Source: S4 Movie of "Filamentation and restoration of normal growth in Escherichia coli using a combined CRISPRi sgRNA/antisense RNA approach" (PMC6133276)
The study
The authors use inducible CRISPR interference (dCas9 plus guide RNAs) to lower expression of ftsZ, a gene for a cell division protein, in Escherichia coli BL21 (DE3) pLysS. They compare ways of ending the knockdown, including removing the inducers and expressing antisense RNA against the guides.

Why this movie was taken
It is the inducer-removal case, with no inducer of the antisense RNA (AHL) added. Cells sit in a microfluidic trap about 1 µm high, fed by medium channels, at 37°C. The medium contains 215 µM IPTG (induces guide RNAs) and 46 nM aTc (induces dCas9 and mVenus) for 2 hours; after that it has no inducers. Printed labels give the medium ("+IPTG/aTc" or "w/o IPTG/aTc"). Single panel, overlay of bright field/phase contrast, mRFP (red, constitutive, from the antisense RNA plasmid) and mVenus (reporter on the CRISPRi plasmid; its display colour is not stated). Exposure times were adjusted automatically. Clock in hh:mm, from 00:10 to 13:50, about 20 min per frame. Scale bar 10 µm.

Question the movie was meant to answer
How do growth, shape, division and fluorescence of the cells behave during induction and after the inducers are removed?

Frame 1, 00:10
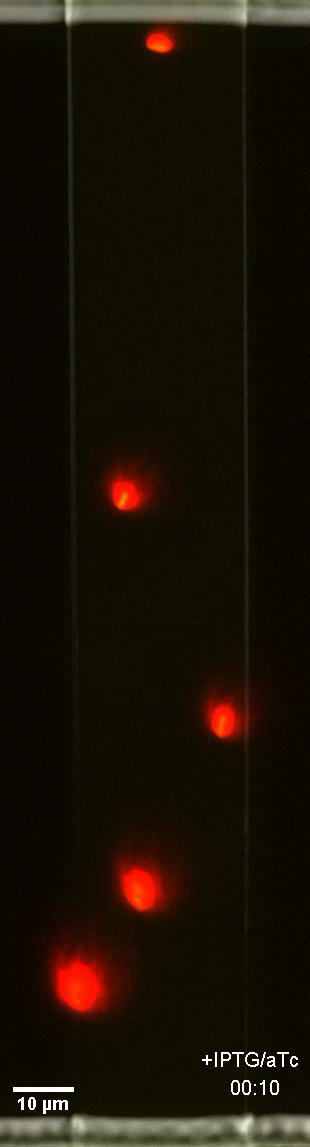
The system is a handful of *E. coli* cells whose division machinery is about to be starved of one protein. FtsZ normally polymerises into a ring at midcell, recruits the rest of the divisome and directs the septal wall synthesis that splits a rod in two. Here aTc switches on dCas9 and mVenus, while IPTG switches on the guide RNAs. The dCas9–guide complex binds *ftsZ* and blocks transcription without cutting the DNA. FtsZ already made must then be diluted by growth, so division should fail only gradually, while elongation, which uses separate wall-building machinery, can continue. After two hours the inducers are withdrawn, testing how fast cells lose repression without antisense help.

Ten minutes into induction, five well-separated founders occupy the trap and none is filamentous. The clearest shows a rod-like core only about 2–3 µm long, a normal size for *E. coli*, so existing FtsZ has probably supported division until now. All carry strong constitutive mRFP, whose halo exaggerates their width. The core's distinct signal could be early or leaky mVenus, or simply the cell body in transmitted light; with automatic exposure, brightness cannot settle this. No effect of the knockdown is visible yet.

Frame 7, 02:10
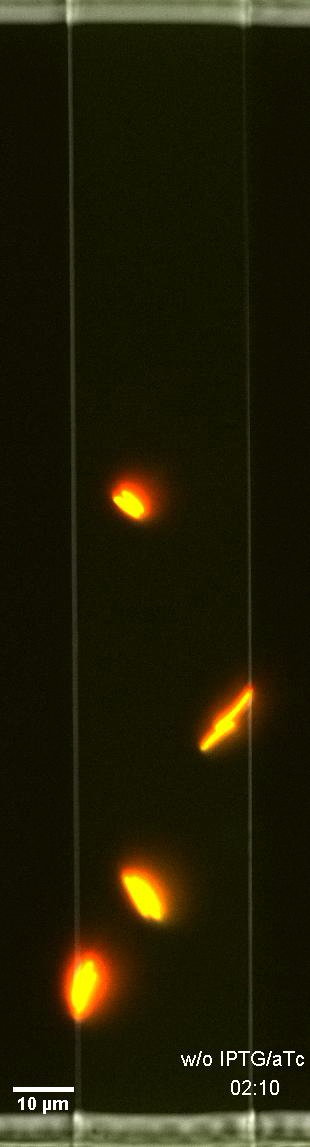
The founders finish one last round of division on FtsZ they already had, then elongate without dividing again, as expected when *ftsZ* transcription is blocked while wall synthesis continues. Three of them, the uppermost, the one near the trap edge and the upper of the lowest two, are about 4 µm long with a midcell notch at 00:30–00:50. By 01:10–01:50 each has become two sisters that slip out of line and lie side by side; by 02:10 those sisters lengthen with no new notch. The lowest founder curves into an L whose arms then fold together, so whether it has divided is unclear. The founder nearest the channel shows no notch: it lengthens as one rod from roughly 5–6 µm at 00:50 to about 10 µm at 01:30, with one pole already in the channel, and is gone by 01:50, probably carried off by flow.

mVenus becomes evident by 00:30–00:50 and then dominates every group, which fits aTc induction, although automatic exposure rules out quantifying it. This favours early mVenus over transmitted light for the core seen at 00:10. Ten minutes after the switch, dCas9 and guides already made should still be repressing *ftsZ*, so no recovery is expected yet.

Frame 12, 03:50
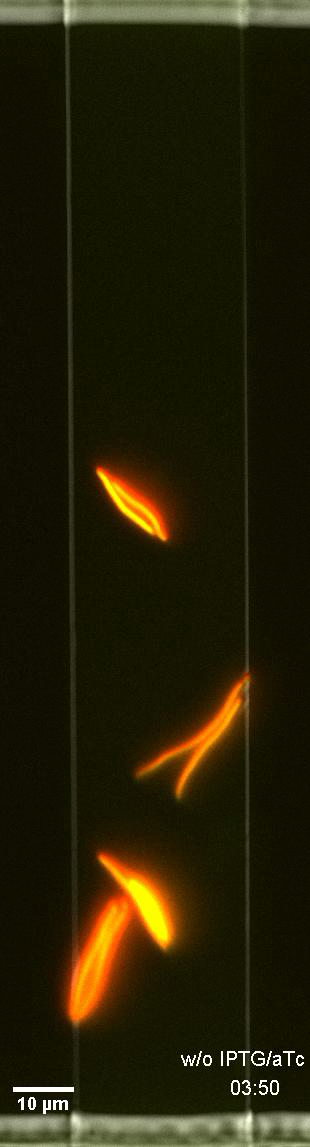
Inducer withdrawal has not restored division: nearly two hours later the cells are still turning into filaments. The pair at the trap edge is clearest. Each member grows from roughly 8 µm to 20 µm or more, stays unconstricted, and splays from its neighbour into a Y. The uppermost pair lengthens about 2.5-fold and bows apart, and the two lower groups extend until they touch. I see no separation into new daughters, so biomass is more than doubling while cell number holds. Elongation is evidently intact. Persisting dCas9–guide complexes probably keep *ftsZ* repressed while growth further dilutes the remaining FtsZ.

mVenus is fading relative to mRFP in the edge pair and lowest group, consistent with lost synthesis and dilution by growth. The group between the trap edge pair and the lowest group remains saturated. Shared exposure cannot explain that contrast; cell-to-cell differences in reporter load or tighter stacking could. Falling mVenus suggests dCas9 expression is ending, but does not measure active repressor.

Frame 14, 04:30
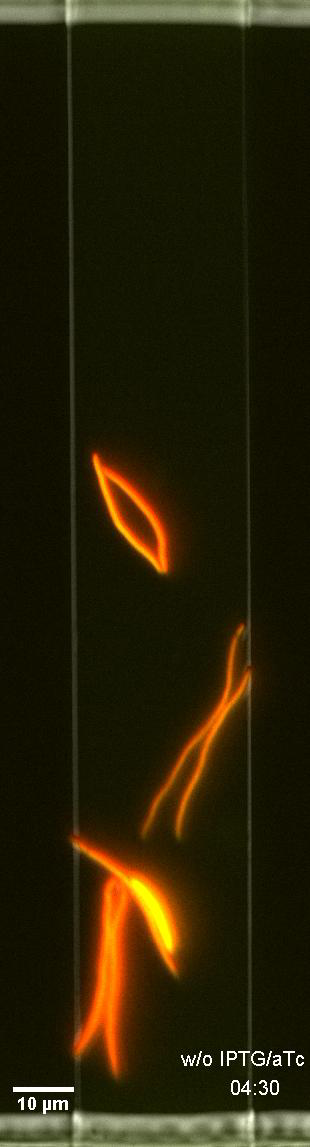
Two and a half hours after inducer withdrawal, wall elongation still outruns division. The filaments lengthen about 1.4–1.5-fold in 40 minutes: the edge pair goes from roughly 20–24 µm to 29–38 µm, and the lowest pair from about 21 µm to about 30 µm. This implies a mass doubling time of roughly 70–80 minutes, so growth is not arrested. I see no constrictions or new daughters, so FtsZ is probably still too scarce to form working rings. The uppermost pair bows into an eye, suggesting that its poles stay together while the growing sides buckle.

mVenus now fades relative to mRFP in the uppermost pair too, as dilution predicts.

The saturated group now suggests another explanation. Its mVenus-rich body stays about 13 µm long while dimmer tips extend beyond both ends. It may contain a cell that has stopped growing, and so stopped diluting mVenus, beside a growing filament. Overlap between sliding filaments remains possible.

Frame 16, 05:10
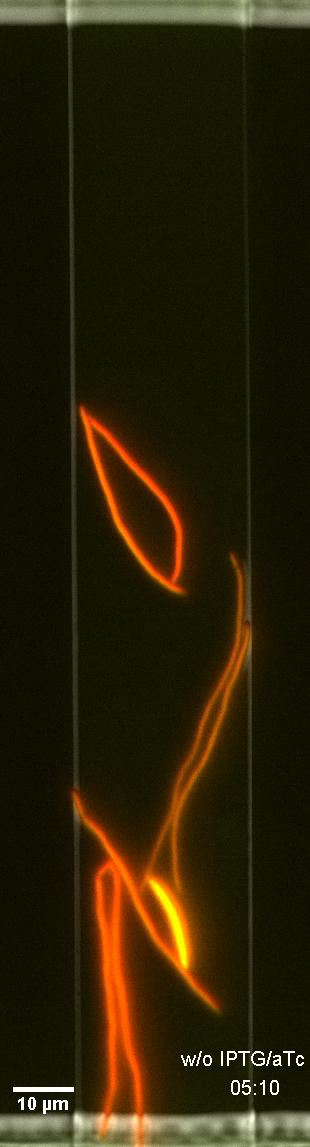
More than three hours after inducer withdrawal, the growing cells are still elongating without dividing. Visible filaments lengthen about 1.5-fold in 40 minutes, the uppermost pair from about 23 to 36 µm, so mass doubles in about 60–70 minutes. No constrictions appear. At this rate, even a perfectly stable repressor should be down to roughly a sixth, so the remaining dCas9–guide complexes may still silence *ftsZ*, or new FtsZ may not yet have reached ring-forming levels throughout such large cells. mVenus keeps fading relative to mRFP in the uppermost pair.

The mVenus-rich group now resolves into two cells: a filament growing from about 28 to 43 µm peels away from a short cell of about 16–17 µm. The short cell was near 14 µm at 04:30, so it has not stopped, but its gain of about a fifth is well below the filament's. Heavy expression burden could have slowed it, or slow growth could have kept its mVenus concentrated.

The lowest pair now reaches the channel, where flow could remove it.

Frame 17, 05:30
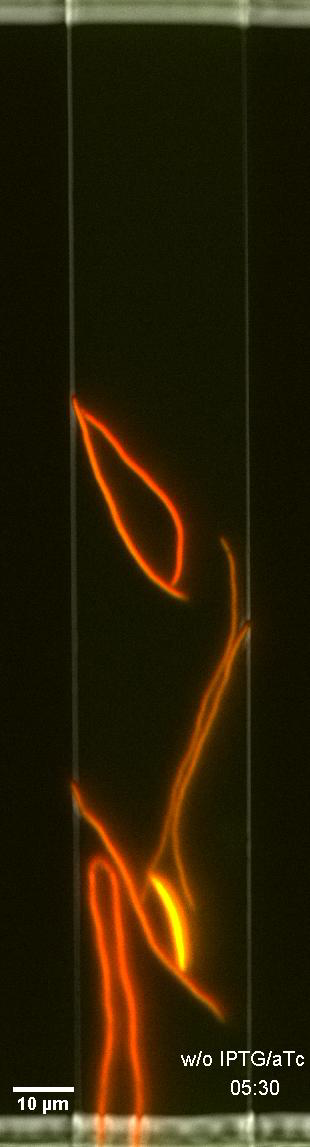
The filaments still elongate without dividing 3.5 hours after inducer withdrawal, but growth seems slower. The uppermost pair and the filament beside the mVenus-rich cell gain only about 5–9%, against the roughly 22–28% per 20 minutes of the earlier intervals, and every cell I can follow shares the dip. One interval cannot show whether this lasts. A dip common to all cells could reflect a shorter real interval between frames as well as biology; wall contact, buckling or the burden of very long cells could contribute. Slower growth would also dilute the remaining repressor more slowly. No constriction is visible, so FtsZ is probably still too scarce or not yet organised into working rings.

The angular junction of the lowest cells opens into a smooth hairpin, so they may be one folded filament or two sisters still touching pole to pole. The limbs spread as the wall relaxes the bend, while both ends reach the channel without being swept away.

The short cell stays near 16–17 µm and rich in mVenus, consistent with slow growth limiting dilution.

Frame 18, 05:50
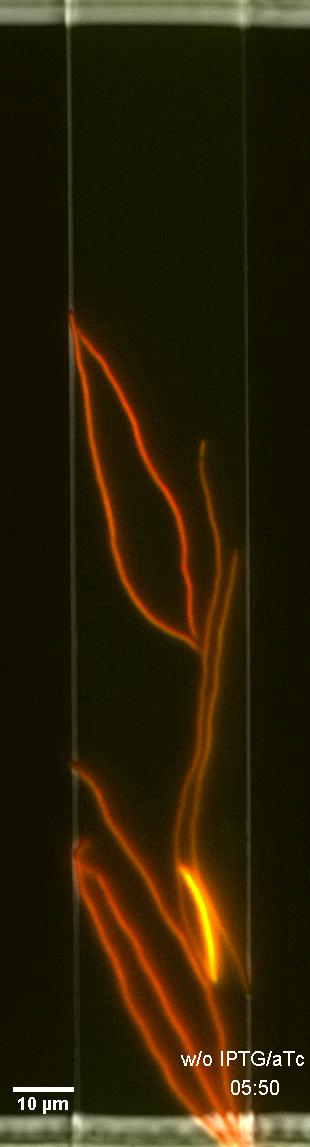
The filaments have resumed fast elongation without dividing, so the slowdown I suspected at 05:30 was not a lasting change. The uppermost pair goes from about 38 to 60 µm, the longer edge-pair cell from about 63 to 94 µm, and the filament beside the mVenus-rich cell from about 46 µm to at least 64 µm. A 1.5-fold gain in 20 minutes is surprisingly steep. Averaged with the preceding interval, it implies doubling in roughly 55–60 minutes, so uneven frame timing may explain both. No constrictions are evident along the filaments, suggesting that FtsZ still cannot build working rings nearly four hours after withdrawal.

The mVenus-rich cell also lengthens, from roughly 17 to 19–20 µm, although overlap obscures one end. It keeps growing slowly, retaining mVenus through weak dilution.

The lowest hairpin is now sharply folded against the wall, its limbs converging in the channel, probably under flow. At the fold one limb ends in a hooked free tip that juts about 5 µm past the point where the other limb meets it, so these are now two filaments. Either sisters that only touched at their poles have slid past each other, or the bend has come apart; no septum was caught.

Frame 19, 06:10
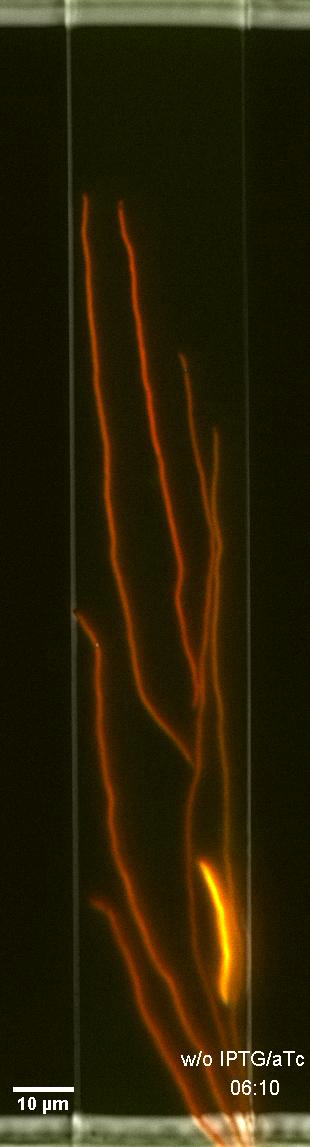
The filaments are still elongating rapidly without visible division, more than four hours after withdrawal. The uppermost cells go from about 60 µm to roughly 85 and 95–100 µm. A second steep interval makes uneven frame timing a weaker explanation. Since 05:10 they have doubled in about 40–50 minutes, so growth has probably sped up, perhaps as the burden of making dCas9 and mVenus lifts. No constrictions are evident, so septation still lags behind elongation.

Both ends of the uppermost pair are now apart, showing two separate filaments. Their earlier eye was probably end contact and buckling, now released.

The lowest hairpin has lost a limb, leaving one filament with a hooked tip near the wall. The missing limb is the one that already had a free end at the fold, so it was probably a separate filament drawn out through the channel it had entered.

The mVenus-rich cell lengthens by about a fifth, to roughly 24–25 µm, confirming that it is growing, though more slowly. Its kinked, dimmer lower end shows no clear septum.

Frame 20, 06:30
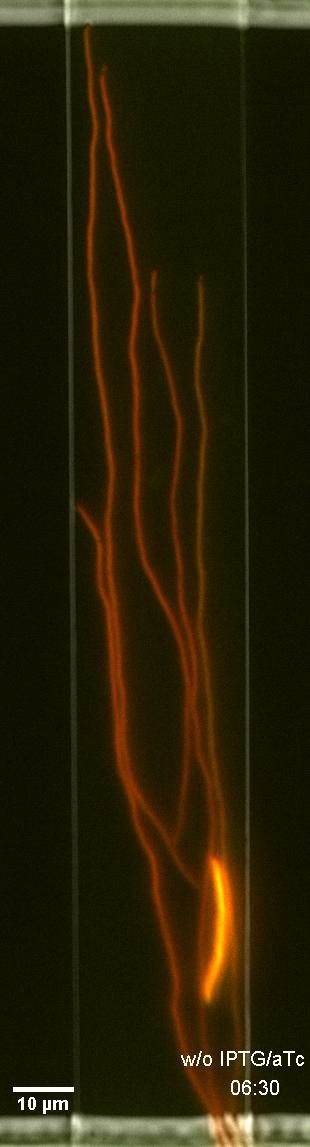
More than four hours after inducer withdrawal, biomass growth still runs ahead of septation. The uppermost filaments go from roughly 96 and 84 µm to about 147 and 131 µm, a third steep interval, and show no clear constriction. They have grown about fourfold since 05:10, doubling in about 40 minutes. A stable repressor inherited from induction should therefore be down to roughly a twentieth, so simple dilution now looks less sufficient. A few remaining dCas9–guide complexes, leaky expression or slow rebuilding of ring-forming FtsZ could each extend the delay.

Both ends of these filaments have advanced, and the longest now spans most of the trap, with one pole at the far channel. The shorter filament rooted at the near channel has disappeared, probably washed out.

The mVenus-rich cell measures 24–25 µm again, so it shows no gain in this interval, but it is still about 1.4 times its length at 05:10. It grows several-fold more slowly than its neighbours, and its strong mVenus again fits weak dilution.

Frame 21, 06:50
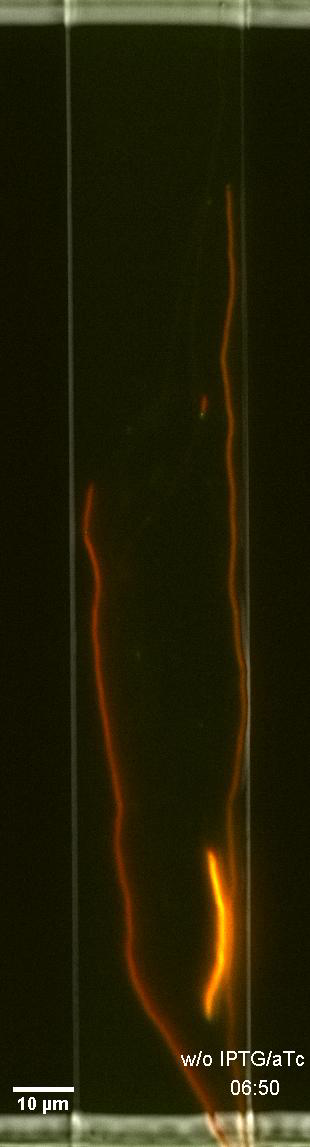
Loss of whole filaments, rather than division, thins the population now: the longest uppermost filaments and several neighbours are gone, leaving two long filaments and the mVenus-rich cell. Two faint thread-like remnants, tens of micrometres long, and a scatter of new fixed specks lie in the middle of the trap, so some filaments probably burst and left envelope behind, while others may have been pulled out by flow. In uropathogenic *E. coli*, some undivided filaments also elongate and then suddenly lyse, and lysing filaments are on average longer than those that go on to divide (PMC9233674). Failed septation thus probably carries a physical cost here.

The filament along the wall still elongates, its visible part going from about 140 to 155 µm with no clear constriction. Its lower end lies in the channel, so sliding could contribute. It keeps more mVenus relative to mRFP than the other survivor, suggesting uneven reporter loss between cells.

A body about 3 µm long, carrying mRFP, lies along one of the thread-like remnants. That favours a fragment of a broken filament over a first short daughter; no septation was caught, so it does not show restored division.

The mVenus-rich cell reaches about 28 µm, a gain of roughly an eighth, so it grows slowly.

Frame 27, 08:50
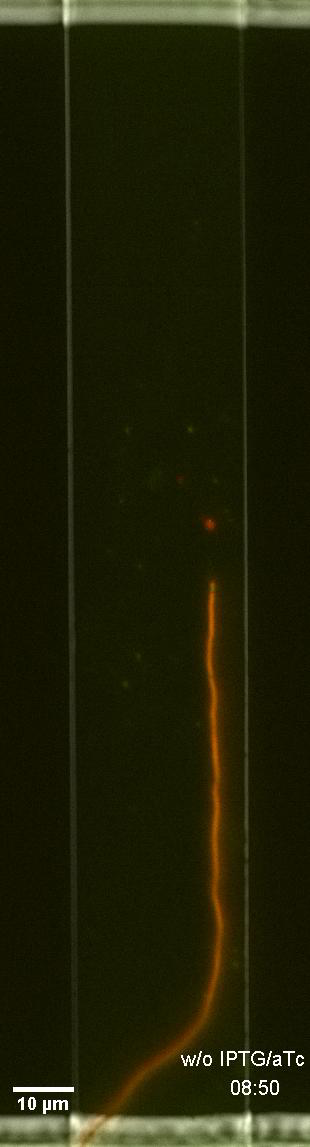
The last remaining cell now grows faster than before, as a filament that does not divide. The mVenus-rich cell goes from about 28 µm to 41 µm by 07:30 and 82 µm by 08:30, gaining 20–28% every 20 minutes and doubling in roughly an hour, against more than two hours between 04:30 and 06:50. By 08:50 about 100 µm is visible, with its lower end in the channel. Its earlier slow growth was therefore reversible, probably an expression burden that eased after inducer withdrawal.

mVenus now falls relative to mRFP, as renewed growth would dilute it. Inherited dCas9–guide complexes should thin in parallel, but this cell started its fast dilution hours after its neighbours. No constriction is evident nearly seven hours after withdrawal, consistent with *ftsZ* still being repressed or FtsZ still rebuilding.

The other filaments are gone, one by 07:10 and the wall-hugging one by 07:30, after its tip had advanced further. More specks are left in the trap, so bursting as well as washout could have removed them. The small mRFP-carrying body seen at 06:50 drifts about 20 µm toward the near channel, rounds up and from about 07:50 stays as a fixed spot that does not grow, so it was probably a fragment or dying cell, not evidence of restored division.

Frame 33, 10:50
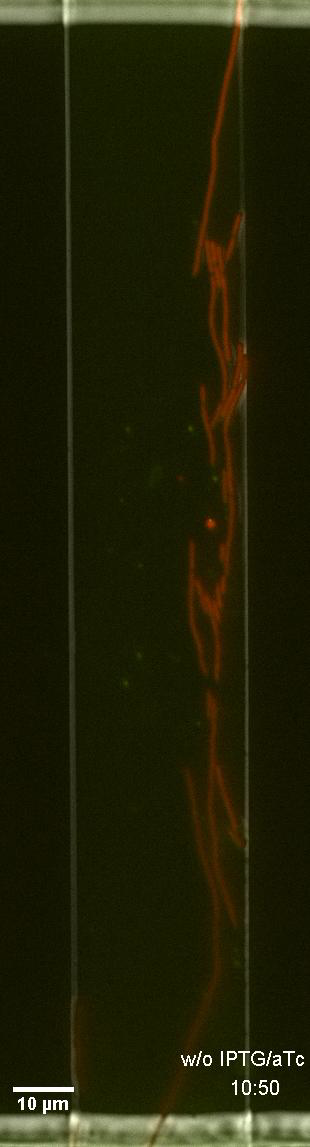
Division has returned about eight hours after inducer withdrawal. The surviving filament, once the mVenus-rich cell, first keeps elongating: its visible length goes from about 103 µm to 133 and 166 µm, then spans the trap by 09:50. A notch about 17 µm behind its leading pole at 09:30 is still there at 09:50, and by 10:10 a free end hangs from the far channel at about that place, so this notch was probably the first septum. Overlapping ends low in the filament at 10:10 mark a second cut. By 10:30 at least six breaks run along the visible length, and by 10:50 daughters of roughly 12–45 µm slide past one another as they grow.

So many cuts within 20–40 minutes suggest FtsZ crossed the ring-forming threshold through most of one shared cytoplasm, probably forming rings between chromosomes that had kept replicating and segregating. The cuts are uneven: the piece reaching into the near channel is still about 60 µm long. Division is restored but normal length is not.

mVenus keeps falling relative to mRFP, fitting dilution of induction-era proteins. This cell grew at least tenfold from its slow-growing length before dividing, so repressor dilution remains a plausible cause of the delay, alongside slow FtsZ rebuilding.

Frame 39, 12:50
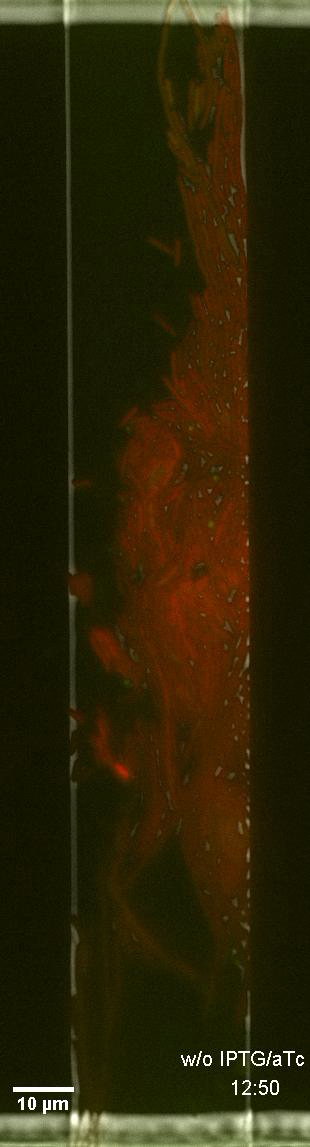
Division has now largely caught up with growth, so one recovered filament is seeding a dense microcolony more than ten hours after inducer withdrawal. Further septation cuts the daughters into shorter rods: free cells at the colony edge are about 5 µm long by 12:50, near normal, though packing hides most lengths. The occupied area grows roughly fourfold in two hours, a doubling time near an hour even before losses, so the lineage has kept growing briskly. FtsZ is probably abundant enough to reuse the many potential division sites between chromosomes.

Recovery is uneven. A filament reaching into the near channel stays at least 75 µm long from 11:10 to 11:50, and only by 12:10 is its free end cut into rods of about 14 µm. Long cells persist near both channels at 12:50; some may have re-entered from outside.

mRFP persists with little evident mVenus in the colony, fitting continued reporter dilution. The stationary mRFP spot never grew before the colony covered it by 12:10, supporting debris. A separate short, very mRFP-bright body now sits at the end of a small group of rods outside the colony, so mRFP content also differs between cells.

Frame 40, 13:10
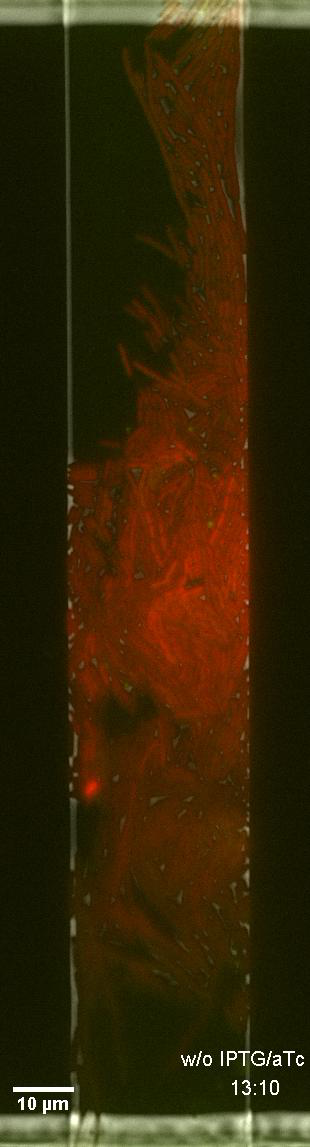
The colony is now pressing against both trap walls, because restored division keeps turning growth into more cells. Across its middle it has filled the empty strip beside the far-side wall within 20 minutes, and the occupied area grows by about 1.3-fold, which fits the earlier doubling time near an hour. Free rods at its upper edge are roughly 5–7 µm long, so FtsZ is probably keeping septation in step with elongation in those cells. Long cells still appear near the upper channel, so normalisation remains incomplete.

With sideways space gone, growth should push cells toward the channels. They lie mostly along the trap axis at the upper end but swirl in the packed middle, where gaps persist.

mRFP looks brighter there than toward the lower end; overlap or cell-to-cell expression differences could explain it, and automatic exposure limits comparison with 12:50. mVenus remains hardly evident, giving no sign of renewed induction.

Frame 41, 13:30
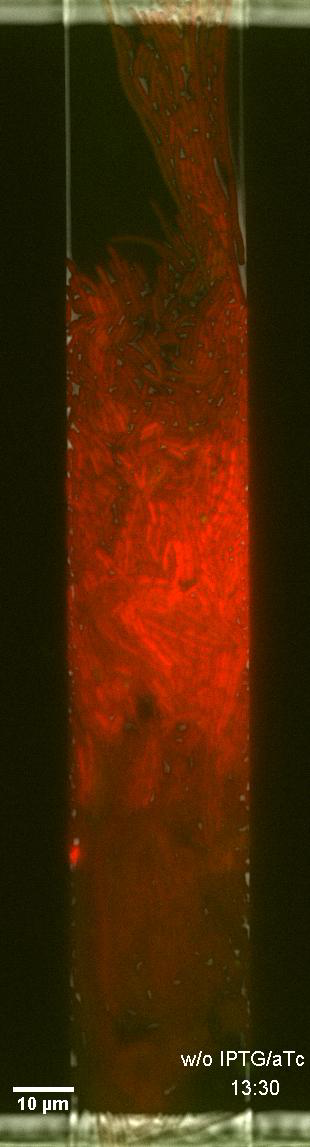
The recovered population has become a jammed, expanding colony, with division now supplying cells faster than the trap can hold them. The colony reaches both side walls over most of the trap's length. Its front along the far-side wall advances roughly 30 µm in 20 minutes, and the lower gaps close. Occupied area rises by about a quarter, a minimum now that cells can leave at the channels.

Growth pressure probably moves cells toward both channels. A short, very mRFP-bright body that ended a group of rods outside the colony at 12:50 is carried about 11 µm toward the lower channel and against the wall, staying about 3 µm long; it may be a non-growing cell. A small gap and a nearby bright speck in the packed middle shift only about 1 µm, which could mark a still centre or simply stuck objects.

Rods at the front splay into free space, while the upper stream still holds long, axis-aligned cells, so length recovery remains uneven. mRFP is strongest in the middle, but automatic exposure prevents reading this as increased expression. mVenus shows no general return.

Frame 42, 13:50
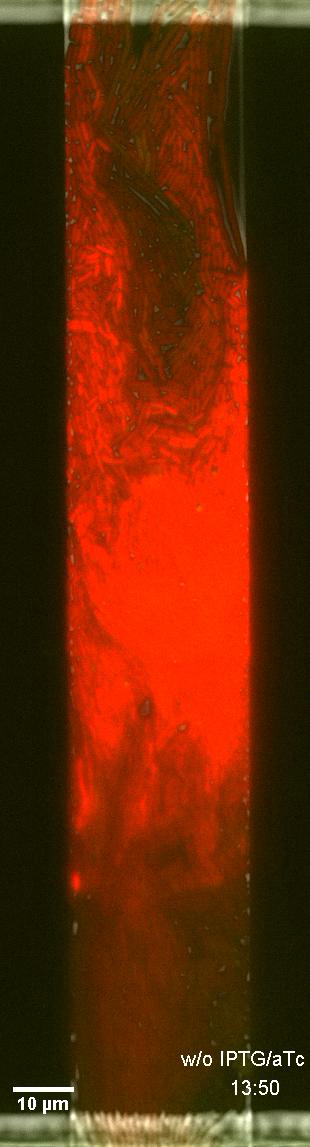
The recovered lineage has essentially filled the trap nearly 12 hours after inducer withdrawal. Growing, dividing cells have closed the open region beside the far-side wall within 20 minutes, leaving a sliver near the upper channel. Further growth must push cells out, so occupied area no longer measures growth rate. Long cells beside that sliver show that length recovery remains incomplete.

The mRFP-rich population extends roughly 10 µm or more toward the lower channel, and the short mRFP-bright body moves another 4–5 µm that way along the wall. The gap and bright speck stay put, with dim wedges below them like wakes. They are therefore probably stuck obstacles that cells stream around, rather than markers of a still centre.

mRFP saturates mid-trap but stays dim in an upper pocket and the lower end. Exposure may explain the overall rise, but not this contrast; lineage differences, stacking or slower growth might. mVenus still shows no general return, giving no sign of renewed induction.

